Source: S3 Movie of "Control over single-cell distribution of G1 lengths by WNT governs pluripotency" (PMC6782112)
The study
The authors use live imaging of human embryonic stem cells (H9 line) to measure how long individual cells spend in each cell-cycle phase, and ask whether this relates to what the cells later differentiate into.

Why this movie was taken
It is part of the basic description of the cell-cycle reporter in undifferentiated, self-renewing cells, apparently in mTeSR1 medium. Cells carry a lentiviral FUCCI reporter: mCherry-CDT1 (red) marks G1 and mAG-GEMININ (green) marks S/G2/M; a cell with neither protein shows no colour. Single panel, a small cropped field (82 x 83 pixels), Olympus DSU confocal, 37 °C, 5% CO2. One frame every 10 min; the printed clock (h:min:s) runs from 00:00:00 to 02:20:00. No scale bar. Small coloured marks lie on some cells in the first frame; the paper does not explain them, but they may be tracking marks.

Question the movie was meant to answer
How do the reporter colours change as cells pass from M phase into G1, and with what timing?

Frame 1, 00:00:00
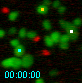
These human embryonic stem cells are cycling without differentiating, and two ubiquitin ligase systems let the FUCCI reporter show each cell's phase. In other work, APC/C destroys geminin from late mitosis through G1, while S-phase ligases destroy CDT1 once replication starts. mAG-GEMININ therefore builds up through S, G2 and early M, and mCherry-CDT1 marks G1. In somatic cells the native proteins oscillate the same way and restrict DNA replication to once per cycle; in mouse pluripotent cells native geminin can persist through G1 (PMC3083515), so the reporter shows ligase activity rather than native geminin level. At mitotic exit one reporter must be degraded and the other newly made and matured, so a newborn cell may pass through a gap with neither. The movie asks how that handover is timed.

At this moment most visible cells are in S, G2 or M: about twenty nuclei hold mAG-GEMININ, against only three compact ones with clear mCherry-CDT1. That fits the short G1 known for pluripotent cells, although cells with neither reporter are invisible here and go uncounted. GEMININ levels vary between nuclei, as expected of an unsynchronised population, though focal depth could contribute.

The three cells carrying marks are all GEMININ-positive. Two, near the top edge and at the lower left, still hold it in compact, fairly bright nuclei, as in interphase. The one in the right-hand cluster has dimmer signal spread over a broad area, perhaps because nuclear envelope breakdown has already let the reporter fill a mitotic cell, but without visible chromosomes one frame cannot establish this. No division is evident yet.

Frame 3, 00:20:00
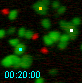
The cell marked near the top edge has probably entered mitosis. Its mAG-GEMININ stays in a compact, bright nucleus through 10 min, then by 20 min fills a clearly wider and dimmer area. Nuclear envelope breakdown would do this in one step: the reporter is no longer held in the nucleus and dilutes into the rounded cell's cytoplasm. The area widens by about a third while total GEMININ signal does not fall, so redistribution explains the dimming better than destruction. That fits APC/C still being held back from geminin, as in other cells before anaphase. A focus shift or an overlapping neighbour could add to the effect, and chromosomes are not labelled to settle it.

The marked cell in the right-hand cluster stays dim and spread out, consistent with being already mitotic without yet losing GEMININ. The third marked cell keeps its GEMININ compact and unchanged, consistent with interphase.

The three CDT1-positive cells remain in G1. No cell has visibly divided or switched reporters, so the handover has yet to begin.

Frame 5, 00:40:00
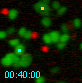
The marked cell in the right-hand cluster has probably left mitosis and begun the handover to G1. At 30 min its diffuse mAG-GEMININ is about a fifth weaker and weak mCherry-CDT1 already lies alongside it; nuclei with as much GEMININ show no such signal, so this is probably a real overlap of the two reporters. By 40 min GEMININ is essentially gone there, and two faint, separate CDT1 patches lie where the one broad cell was, most simply its two daughters. Nearby nuclei keep their GEMININ, so bleaching or defocus of the whole field cannot explain the loss. This supports my earlier reading that the cell was already mitotic.

APC/C is probably destroying geminin here, while CDT1 escapes destruction as Skp2 is removed. In other cells CDT1 begins to accumulate during M phase itself (PMC4370595), and since mCherry needs time to mature, such prompt signal probably includes reporter made before division ended. This cell therefore shows no gap with neither reporter at 10-min sampling.

The top marked cell remains broad and dim, consistent with continuing mitosis. The third marked cell keeps its GEMININ and has not divided.

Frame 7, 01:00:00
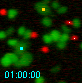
The two presumed daughters are settling into G1. Their faint mCherry-CDT1 patches become compact and about twice as bright by 50 min and about three times as bright by 60 min, while GEMININ stays undetectable in both. The same mark now sits on each, which supports a sister pair. The compaction suggests CDT1 being imported into re-formed nuclei, and the brightening suggests accumulation, or maturation of mCherry made earlier. Visible CDT1 therefore builds over tens of minutes, more gradually than GEMININ disappeared. The three older G1 cells have also brightened since the start, over an unchanged background, so they too still appear to be accumulating CDT1.

The third marked cell has probably just entered mitosis. Its GEMININ stays compact through 50 min, then by 60 min spreads into a broad, dim area, repeating the change seen earlier in the top marked cell. Envelope breakdown fits best.

The top marked cell has stayed diffuse for about 40 min and still holds GEMININ, as expected if APC/C is not yet destroying it before anaphase.

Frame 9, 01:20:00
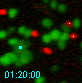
The top marked cell has now probably left mitosis. It had stayed diffuse since 20 min, but its mAG-GEMININ weakens slightly at 70 min and is gone by 80 min, so most of the loss takes no more than about 10 min, while neighbouring nuclei keep theirs and general bleaching cannot explain it. APC/C, released from its spindle-checkpoint brake, is probably destroying geminin, as known in other cells. The cell drifting out of focus remains possible, since its daughters cannot be resolved. A slight mCherry-CDT1 increase may already accompany the remaining GEMININ at 70 min, and a faint, spread haze of CDT1 above background is left at 80 min. This newborn stage is therefore nearly dark but probably not free of both reporters. From spreading to loss took roughly an hour.

The earlier sister pair remains in G1. Both hold mCherry-CDT1 without GEMININ, still somewhat weaker than in the three older G1 cells, as expected if the reporter is still building up.

The third marked cell stays broad and dim with GEMININ present, consistent with mitosis before anaphase.

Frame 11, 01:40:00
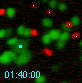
The top marked cell has now probably completed division, and its presumed daughters are entering G1. Where its GEMININ disappeared, two separate spots of mCherry-CDT1 carry matching marks: already resolved though faint at 90 min, and stronger overall by 100 min, with no detectable GEMININ. This makes loss of focus a less likely explanation for the earlier fading. The pair lies about two nuclear widths apart, as expected if sisters move apart after cytokinesis, though the split itself was not resolved. The nearly dark stage in this cell thus lasts only about one frame, and even then a CDT1 haze was present, so the handover has the same order as in the first division but starts from a weaker CDT1 signal, under half that of the first pair at GEMININ loss. Reporter expression, the amount of carried-over mCherry or focal depth could account for that difference.

The older sisters stay in G1, and their CDT1 now fills more even, rounded areas, consistent with nuclei re-forming and enlarging while reporter accumulates.

The third marked cell remains diffuse and GEMININ-positive about 40 min after spreading, so APC/C has probably not yet cleared geminin there.

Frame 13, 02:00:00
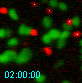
The third marked cell has now probably left mitosis, making this the third M-to-G1 handover. Its diffuse mAG-GEMININ falls by nearly half by 110 min and is undetectable by 120 min, while adjacent nuclei keep theirs. Local destruction by APC/C therefore explains the loss better than bleaching. A weak mCherry-CDT1 patch at one side of the former cell may be a newborn daughter; a fainter haze opposite it could be the sister, but it is not clear and the mark is gone, so division itself is unproven. CDT1 is thus already detectable in the first frame without GEMININ, as in the other two cells. About 50–60 min separate spreading from loss, close to the top cell's timing.

The top cell's daughters are advancing into G1: their CDT1 strengthens gradually into rounder areas, consistent with import into re-formed nuclei. About 40 min after GEMININ loss they hold only about half the CDT1 signal the first sisters had at the same age, so brightness does not simply report time since division; expression or focal depth probably differs between lineages. The first sister pair is brighter but remains below the three oldest G1 cells. No cell has yet visibly switched from CDT1 to GEMININ.

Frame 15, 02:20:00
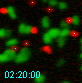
The third marked cell has now probably completed division, and both presumed daughters are entering G1. The weak mCherry-CDT1 patch of 120 min becomes two separate, faint CDT1 spots with matching marks by 130 min, and both are more distinct by 140 min without detectable GEMININ. This fills in the missing sister, although the split itself was not resolved.

The first sister pair keeps accumulating CDT1 and now approaches the three oldest G1 cells, about 100 min after losing GEMININ. Those oldest cells have themselves brightened by at least half since the start, though they now reach the top of the display range, which narrows the apparent difference. The top cell's daughters remain dim after about 60 min, no brighter than the newest pair at 20 min, so lineages differ in how much CDT1 signal they build.

Across all three handovers, GEMININ disappears within roughly 10–20 min and CDT1 is already faintly detectable in the first frame without GEMININ, then builds much more slowly. No cell visibly leaves G1, so the movie does not measure G1 length.

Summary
These self-renewing human embryonic stem cells pass through mitosis by replacing one licensing regulator's reporter with the other. In other cells, APC/C destroys geminin from anaphase, while CDT1 escapes the ligases that remove it in S phase, so origins can be licensed again. Most visible cells stay GEMININ-positive throughout, and three probable divisions occur. The cell in the right-hand cluster is already diffuse at 0 min, loses GEMININ by 40 min and leaves two CDT1-positive daughters. The top cell's GEMININ spreads by 20 min, probably at nuclear envelope breakdown, and is gone by 80 min; two daughters are resolved by 90 min. The third cell spreads by 60 min, loses GEMININ by 120 min and shows two daughters by 130 min. CDT1 then builds up gradually as it concentrates in what are probably re-formed nuclei, and the three original G1 cells also keep brightening. Chromosomes and membranes are unlabelled, so mitotic stages and cytokinesis are inferred. No cell is seen entering S phase.

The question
The movie answers this partly. GEMININ first becomes diffuse, remains so for about an hour (50–70 min, given the sampling) in the two cells whose spreading was seen, then disappears over roughly 10–20 min. In all three cells CDT1 is already faintly detectable in the first frame without GEMININ (40, 80 and 120 min), so no frame shows a cell free of both reporters; the top cell comes closest, with only a haze at 80 min. CDT1 then strengthens about threefold in the first 20 min in the first and third pairs and keeps rising for at least 100 min in the first. Older FUCCI designs are described as failing to label early G1 (PMC13705591); here that period looks dim rather than dark. The pattern is clear at 20–40, 70–100 and 110–140 min. Ten-minute sampling, weak early signal, mCherry maturation and only three divisions limit precision, and anaphase itself cannot be timed.

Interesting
1. Sisters resemble each other in CDT1 brightness more than they resemble other pairs. About 60 min after GEMININ loss the top pair has roughly half the signal the first pair had at that age, whereas the third pair follows the first pair's early rise. Sisters may inherit similar reporter expression or regulator levels; shared focal depth is an alternative. Confidence is low to moderate. Three-dimensional imaging of many pairs, with a constitutive marker for normalisation, would test this.

2. CDT1 can appear before GEMININ is fully lost. In the first cell it is clear at 30 min, and nuclei with equal GEMININ show no such signal, so simple bleed-through is unlikely; it is weaker in the top cell at 70 min and not distinguishable in the third. Early stabilisation in M phase or carried-over mCherry-CDT1 could explain it. Confidence is moderate for the first cell and low for a general rule. Faster imaging with a histone marker and single-reporter controls would decide.

3. The three original G1 cells stay CDT1-positive for all 140 min and brighten by at least half. This need not mean slow cycling or differentiation: in the companion tracked movie of these cells, two sister pairs stay CDT1-positive for about 7–8 h after division, with GEMININ rising during the later part. The present movie therefore probably covers only a part of G1 in which CDT1 is still accumulating. Persistence is clear; their age in G1 is unknown. Longer tracking with a PCNA replication marker would place S-phase entry.

